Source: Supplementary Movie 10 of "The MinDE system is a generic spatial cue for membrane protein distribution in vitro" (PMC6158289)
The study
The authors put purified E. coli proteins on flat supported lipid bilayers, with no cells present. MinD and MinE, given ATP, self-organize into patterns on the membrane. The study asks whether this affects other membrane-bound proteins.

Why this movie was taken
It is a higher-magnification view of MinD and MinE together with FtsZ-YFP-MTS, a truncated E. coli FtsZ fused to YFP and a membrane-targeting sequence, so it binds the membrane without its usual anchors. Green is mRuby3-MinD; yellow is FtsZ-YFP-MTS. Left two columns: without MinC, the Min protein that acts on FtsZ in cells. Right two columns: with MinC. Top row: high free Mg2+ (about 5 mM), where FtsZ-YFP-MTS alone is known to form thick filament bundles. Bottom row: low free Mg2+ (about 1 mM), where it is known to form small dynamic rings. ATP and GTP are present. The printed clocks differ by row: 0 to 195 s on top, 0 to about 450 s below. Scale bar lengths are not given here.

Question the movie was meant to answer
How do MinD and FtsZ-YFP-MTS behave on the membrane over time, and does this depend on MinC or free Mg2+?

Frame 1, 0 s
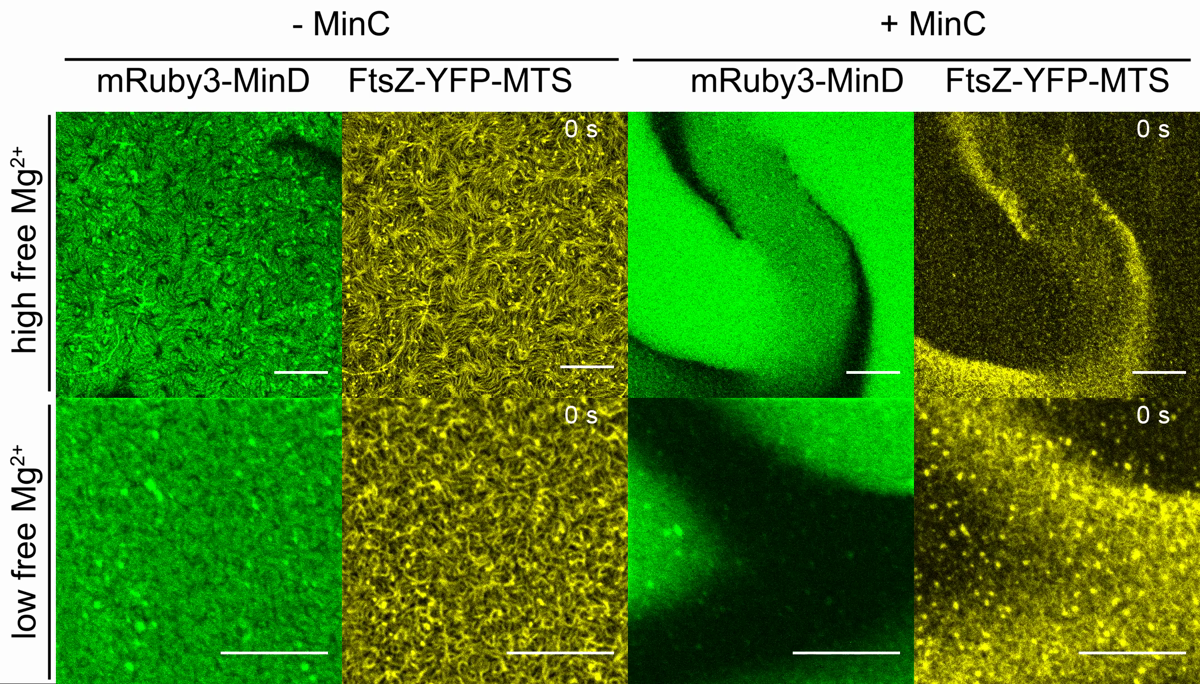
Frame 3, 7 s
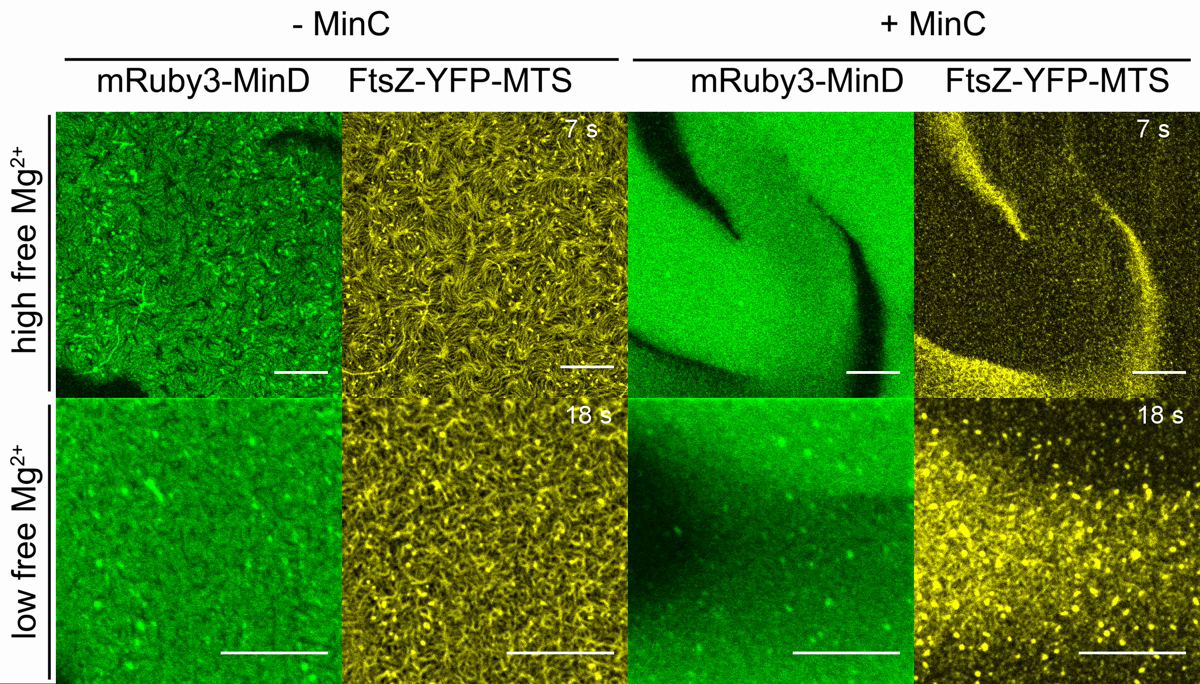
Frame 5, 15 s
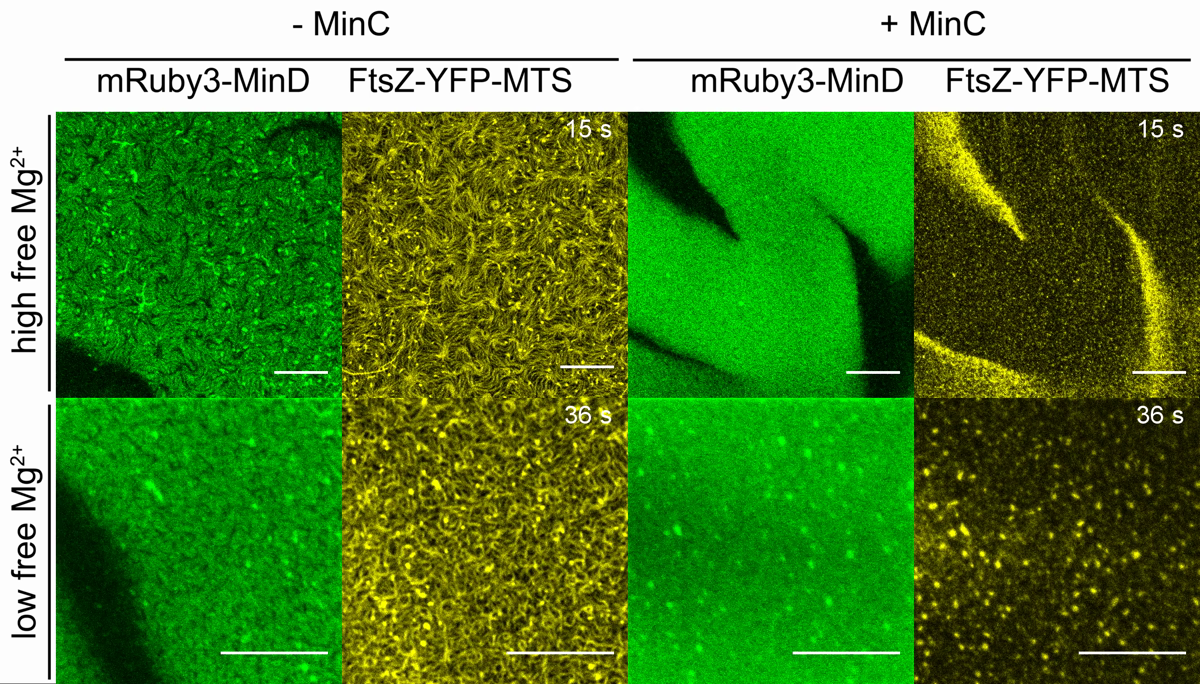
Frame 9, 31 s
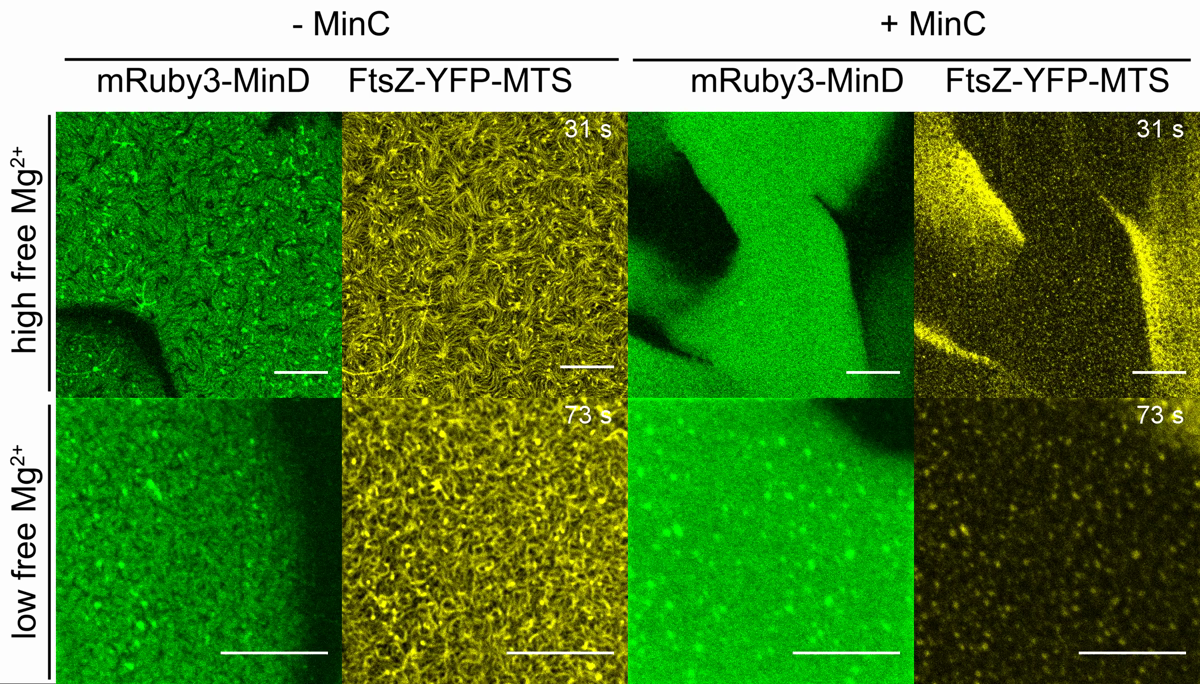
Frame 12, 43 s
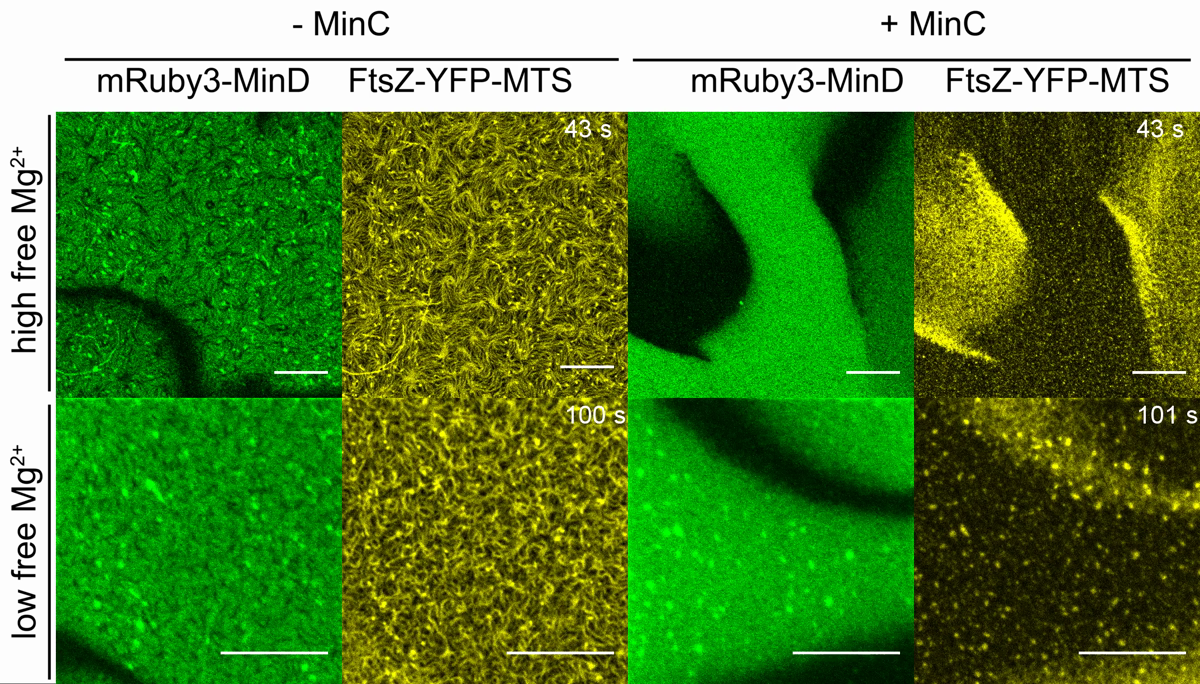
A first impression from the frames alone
FtsZ keeps a continuous refuge along a nearly stationary border between out-of-phase MinD domains. Seen: this border moves only a small fraction of the field in 195 s, while MinD on each side drains and refills. In every sampled frame a bright FtsZ band, thick or hair-thin, lies on or beside it (for example 0, 47, 71, 103, 131, 163, 195 s). FtsZ elsewhere is stripped within the same cycle. The notes describe FtsZ as chasing the gaps, but here it stays on one line for more than one Min period. Inference: the line acts as a node where neighbouring domains alternate, so time-averaged MinD, and presumably MinC, stays too low to finish disassembly. It would be a cell-free, boundary-free analogue of the low-MinD zone known to position FtsZ at midcell. A membrane scratch or lipid defect that pins both proteins is the main alternative.

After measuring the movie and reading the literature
FtsZ survives along seams between out-of-step Min zones
On a flat cell-free membrane with MinC, the division protein FtsZ is wiped away nearly everywhere once per Min cycle, but along most seams where neighbouring Min zones are out of step (10 of 13 measured) a wobbling line of FtsZ stays through the less than about two cycles filmed.

MinD and MinE with ATP sweep this flat membrane in patches that fill and empty about every 115 s. With MinC, FtsZ-YFP-MTS returns only where MinD is low. The first reader saw one oblique border that FtsZ never seemed to leave.

What cannot be tested comes first. MinC carries no label, no lipid dye was imaged, and the movie covers 1.7 cycles. Any cause is inferred.

The observation holds. In all 50 frames FtsZ near the left border stays at or above 124 grey levels (median along the line), while shifted windows fall to 41-45 and are nearly empty in 32-38 frames. A second border on the right does the same. Short stretches do fade to near background. The line swings about 2.5 um as each side fills, so the refuge moves.

The proposed node is supported in part. FtsZ's highest minima sit on a median MinD phase jump of 2.6 rad, against 0.32 over the field; mean FtsZ rises from 65 to 112 and MinD falls from 132 to 98 as the jump grows. Of 13 seams picked by MinD phase alone with MinC, 10 keep FtsZ above shifted windows: 3 of 3 here, 3 of 5 and 4 of 5 in Movie 9 at high and low Mg2+. Three do not. Without MinC 4 of 28 do, but FtsZ is hardly removed anywhere then, so that contrast is weak.

Low MinD alone is not enough. A model responding only to MinD at each point gets the timing (correlation 0.87-0.92) but falls short (98 and 90 predicted, 124 and 116 seen). Pixels away from seams with equal exposure to high MinD do not show this shortfall or show less (1.06, 0.98, 0.89 against 1.21, 1.28, 1.26 on seams), and 20 of 22 seams exceed prediction. FtsZ feedback, a lower MinC share, sideways transport or blur could each supply the rest. A scratch is unlikely.

The source paper prints this field (Supplementary Fig. 16) and its Fig. 5b kymographs contain FtsZ links between bands, uncommented. It shows collision build-up for streptavidin, not mCh-MTS (Fig. 7a). The nearest paper, PMC8155659, obtained a time-averaged cargo refuge on flat membranes with a mutant MinD; PMC9262947 saw FtsZ under standing Min waves; PMC4215534 centred FtsZ in compartments. The effect is thus expected in kind. New, as far as I found, is FtsZ kept on self-made seams with non-mutant MinCDE and no walls. Next: label MinC, add a lipid dye, film many periods, and vary FtsZ to see whether it lengthens seam life.

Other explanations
1. Scratch or lipid defect pinning both proteins (about 5%). Against: the line swings about 2.5 um and back; FtsZ is enriched where MinD is low; seams recur in Movie 9. For: no lipid dye; MinD on the left core peaks at 118-132 against about 184, though blur of a thin line does this.
2. Surviving FtsZ bundles exclude MinD or help hold the seam (about 40% as contributor, 10% as main cause). For: seam FtsZ exceeds matched pixels in 3 of 3 panels; the paper reports FtsZ networks printing a negative image on MinD. Equally compatible: MinC/MinD ratio lower at seams, nonlinear display, blur. Against as the origin of seams: phase jumps occur in Movie 9 without MinC, where FtsZ is everywhere.
3. Sideways sweeping to collision lines, as for streptavidin (about 10%). For: Fig. 7a shows streptavidin collecting between spirals; an excess beyond local MinD is what sweeping would give. Against: the paper states FtsZ-YFP-MTS neither diffuses nor is moved laterally; the detachable cargo mCh-MTS shows no collision build-up in Fig. 7a.
4. Gaps merely chased, no persistence: rejected for the two main seams over 50 frames; possible for the 3 of 13 that fail and for times beyond those filmed.
5. Bleed-through, registration, display artefact: unlikely; channels anticorrelate at zero offset. Grey levels are not concentrations.

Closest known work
Nearest: PMC8155659 (opened, passages). A MinD mutant of higher membrane affinity makes standing waves on flat unconfined membranes and enriches a membrane cargo, on time-average, where MinD is depleted. Same: boundary-free time-averaged refuge. Differs: engineered MinD, cargo 2xMTS-mCherry; FtsZ appears only as background or outlook in the passages read.
PMC9262947 (opened): FtsA-anchored FtsZ on planar bilayers anticorrelates with MinDEC, including standing waves (105 s). Differs: no line keeping FtsZ through the cycle in the passages read; its figures were not viewed.
PMC4215534 (opened, passages): MinCDE in cell-shaped compartments gives a time-averaged MinC minimum and mid-compartment FtsZ-mts. Differs: needs walls.
PMC8175580 (opened, passages): MinDE standing wave chaos, phase waves and moving spiral defects; no FtsZ passage returned.
PMC8494009 (opened, passages): persistent phase-defect lines in heart tissue; no MinD.
PMC6158289: source.
What is left as new: FtsZ-YFP-MTS persisting on self-made seams with non-mutant MinCDE, without walls, and above what local MinD predicts. The search covered openly licensed papers by title and abstract only.

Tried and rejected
Pinned fixed line: rejected, it zig-zags. Dropout in unsampled frames: none at line level, but single rows dip to near background. First local-model test chose the line by its own FtsZ minimum, which is biased; redone on phase-selected pixels and against held-out pixels matched for MinD exposure, where the excess survived. 'Local MinD alone explains it' is therefore rejected. Seam numbers differ between calls (13 skeletons in a check, 22 areas) because size limits differ. A single sinusoid explains 66% of MinD variance and only 38-39% without MinC in Movie 9, so phase seams there are less certain. Scale bar pixel length is approximate. Corrected from the first version: the third main-movie seam does beat its shifts near the line (75 against 57), although its fixed pixels fall to background.

